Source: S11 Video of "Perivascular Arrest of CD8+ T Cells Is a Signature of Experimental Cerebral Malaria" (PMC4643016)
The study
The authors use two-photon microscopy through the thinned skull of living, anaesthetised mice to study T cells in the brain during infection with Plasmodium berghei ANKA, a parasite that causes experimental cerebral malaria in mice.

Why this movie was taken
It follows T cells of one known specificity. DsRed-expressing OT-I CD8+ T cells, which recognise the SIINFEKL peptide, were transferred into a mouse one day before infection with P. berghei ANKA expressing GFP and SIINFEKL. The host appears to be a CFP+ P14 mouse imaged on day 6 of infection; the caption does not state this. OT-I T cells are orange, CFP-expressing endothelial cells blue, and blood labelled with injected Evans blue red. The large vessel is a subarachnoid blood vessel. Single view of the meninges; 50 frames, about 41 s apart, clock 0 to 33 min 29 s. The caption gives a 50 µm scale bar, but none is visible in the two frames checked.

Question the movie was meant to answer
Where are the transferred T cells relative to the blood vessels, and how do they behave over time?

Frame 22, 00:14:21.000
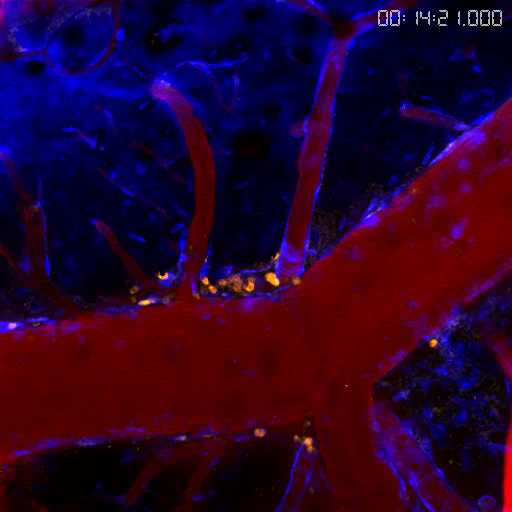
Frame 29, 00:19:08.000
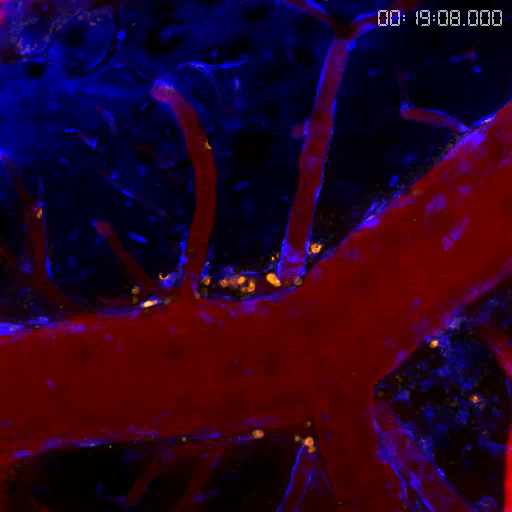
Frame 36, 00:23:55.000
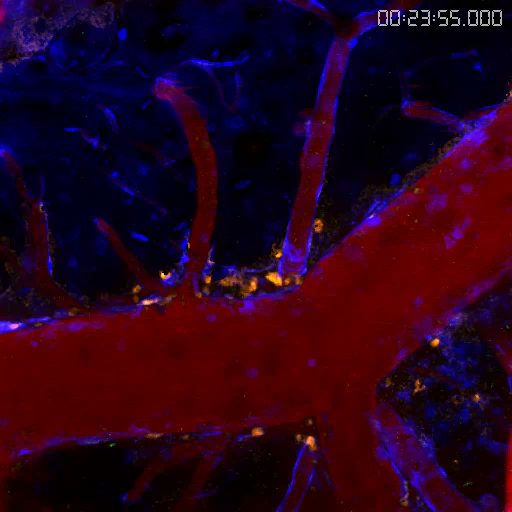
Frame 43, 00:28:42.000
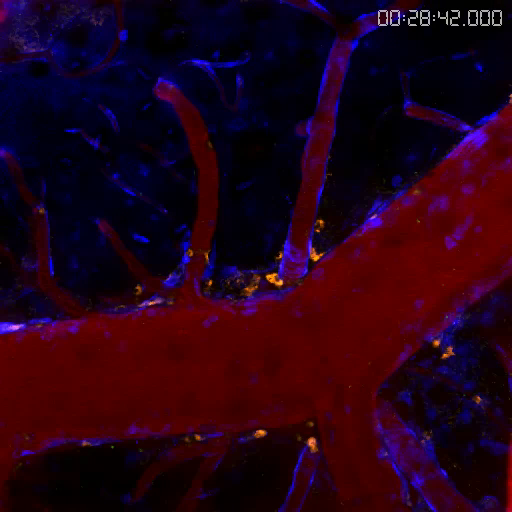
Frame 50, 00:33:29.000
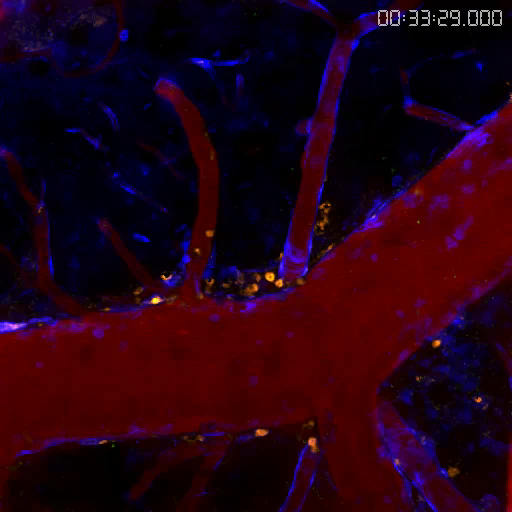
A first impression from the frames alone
Two OT-I cells appear at nearly the same wall site six minutes apart, then form a clump. A DsRed body straddles the CFP-positive wall at 18:27 and stands outside it at 19:08. A second does the same from 24:36 to 25:58. Both move up beside the branch and form one clump by 31:26. Repeated emergence at one place could be a shared exit portal through the wall. It could equally be a perivascular passage leading from the crowded niche under the branch, which would need no diapedesis (inference).

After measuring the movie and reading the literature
Two T cells appear beside one branch junction
In a mouse brain with malaria, two T cells appeared six minutes apart beside the same vessel junction; one of the two could be traced to a crowd of T cells on the other side of the branch and the other could not be traced, so the movie gives no good evidence of a shared hole in the vessel wall.

The deciding test, single optical sections through the branch, cannot be run: the movie is flattened. What follows rests on two cells in one movie.

OT-I T cells crowd into a niche between two branches of a large meningeal vessel. The first reader saw two appear, six minutes apart, on the far side of the right-hand branch, and asked whether they had left the vessel through one exit.

Both bodies are real. One overlaps the endothelial wall in frame 28 and is outside it in frame 29; the other overlaps the wall in frames 37-38. Registration is stable to about 2 pixels. Their first full appearances are 17.7 pixels apart, about 10 µm or one cell, so the place is the same only loosely. The "clump" is a brief meeting: one peak in frame 47, two in frames 48-49.

For one of the two, the second cell, a source is visible. A niche-side body brightens over frames 33-36 and is gone in frame 37, just as the wall body appears. Corrected for haze, the gap signal is 8.4 and 11.1 standard deviations up in frames 35-36 and below baseline in frame 37, when the exit signal rises to 6.0, then 11.8 and 17.3. It is the only gap rise above two standard deviations from frame 4 on. In frame 37 the exit body is joined to the cell under the branch.

Some measurements cut against a simple transfer. The gap body is not joined to the under-branch cell in frame 37. A direct move needs about 16 µm/min, faster than its later 0.7-8.7. Summed signal is level only over frames 36-38 and higher in frame 39. A relay, in which the under-branch cell leaves and another replaces it, fits better than one cell sprinting. Either way the source is the niche side; that the niche lies outside the lumen is inferred.

The first cell is untraced. No precursor was found in the gap, over the branch base or nearby. It may have come by the same passage, from another depth, or through the wall. A wall crossing is shown for none of the two cells, so a shared portal is not supported.

No other movie opened carries an endothelial label. S6 stills show T cells crowding a vessel crotch, viewed but not tracked. A clustering test there favoured repeated sites but is confounded.

The paper reports perivascular, arrested OT-I cells and proposes diapedesis only in its model. The nearest known result is a second wave of neutrophils crossing cultured endothelium near the first. Little is left as new: ordinary movement round a branch explains one cell and may explain the other.

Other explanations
1. Shared exit portal (both cells cross the wall at one place). Needs 2 of 2 crossings; 0 of 2 are shown, and 1 of 2 has a niche-side source. For: both overlap the CFP wall for one or two frames within a cell diameter; cell 1 has no precursor. Against: cell 2's source; any cell above or below a wall overlaps it in projection. Test needed: z-sections; not available. About 8%.

2. Cell 1 crossed the wall, cell 2 came round the branch. For: sudden onset of cell 1 at the wall. Against: no DsRed blob over the branch base beforehand, though a cell there could be dimmed by blood or channel processing. About 25% for cell 1.

3. Cell 1 entered from outside the imaged depth (30 µm stack in Methods, assumed here). For: sudden onset, no precursor. Against: overlaps the wall on arrival. About 25% for cell 1.

4. Drift or focus artefact. Against: stable registration, neighbours stay visible, both bodies last many frames. Under 5%. Ring and C shapes with near-zero centres may be channel processing or clipping and are not read as cell shape.

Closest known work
NEAREST: PMC10407253 (opened by passages): a second wave of neutrophils, added 5 min later, adheres and crosses near the first wave. Same: sequential use of one region minutes apart. Differs: neutrophils, cultured endothelium, crossing actually seen. What is left as new here: at most an untested in vivo T cell example; crossing is shown for 0 of 2 cells.

PMC4643016 (source; opened): same model and cells; no repeated-site event found.

PMC5131904 (opened by passages): OT-I cells slowly crawling or arrested on luminal and extravascular vessel surfaces in the same disease; majority luminal, which keeps wall crossing plausible in general. No shared exit in the passages read.

PMC9827561 (opened by passages): ICAM-1-set endothelial hotspots; neutrophils.

PMC8121105 (opened by passages): brain endothelial tricellular junctions as T cell diapedesis sites, in vitro.

PMC10229608 (opened by passages): antigen recognition slows CD8 T cell crawling at the blood-brain barrier.

PMC9672103 (abstract only): in vivo neutrophil extravasation hotspots near mast cells.

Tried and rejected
- Pair-clustering of track starts in S4 and S6: 15 pairs against null 3.6, and 56 against 24.5. This goes toward repeated sites, so it is reported, but it is not usable: blinking tracks restart in place, T cell density is uneven, and frames are interpolated or near-duplicate.
- Whole-field new-blob count, frames 22-50: missed both events because nearby signal lies in its window; it gives no base rate.
- Blue rise at the wall as endothelial change: 152 to 158 at (304,271) from frame 36 to 37; no change, the pink is overlap.
- Precursor for cell 1: sought in the gap, over the branch base and nearby; none found. This goes against extending the niche route to cell 1.
- One-cell transfer by continuity: gap to under-branch ridge not joined in frame 37.
- Haze as the whole gap rise: rejected by regression on four haze strips.
- S3 as control: no endothelial label.

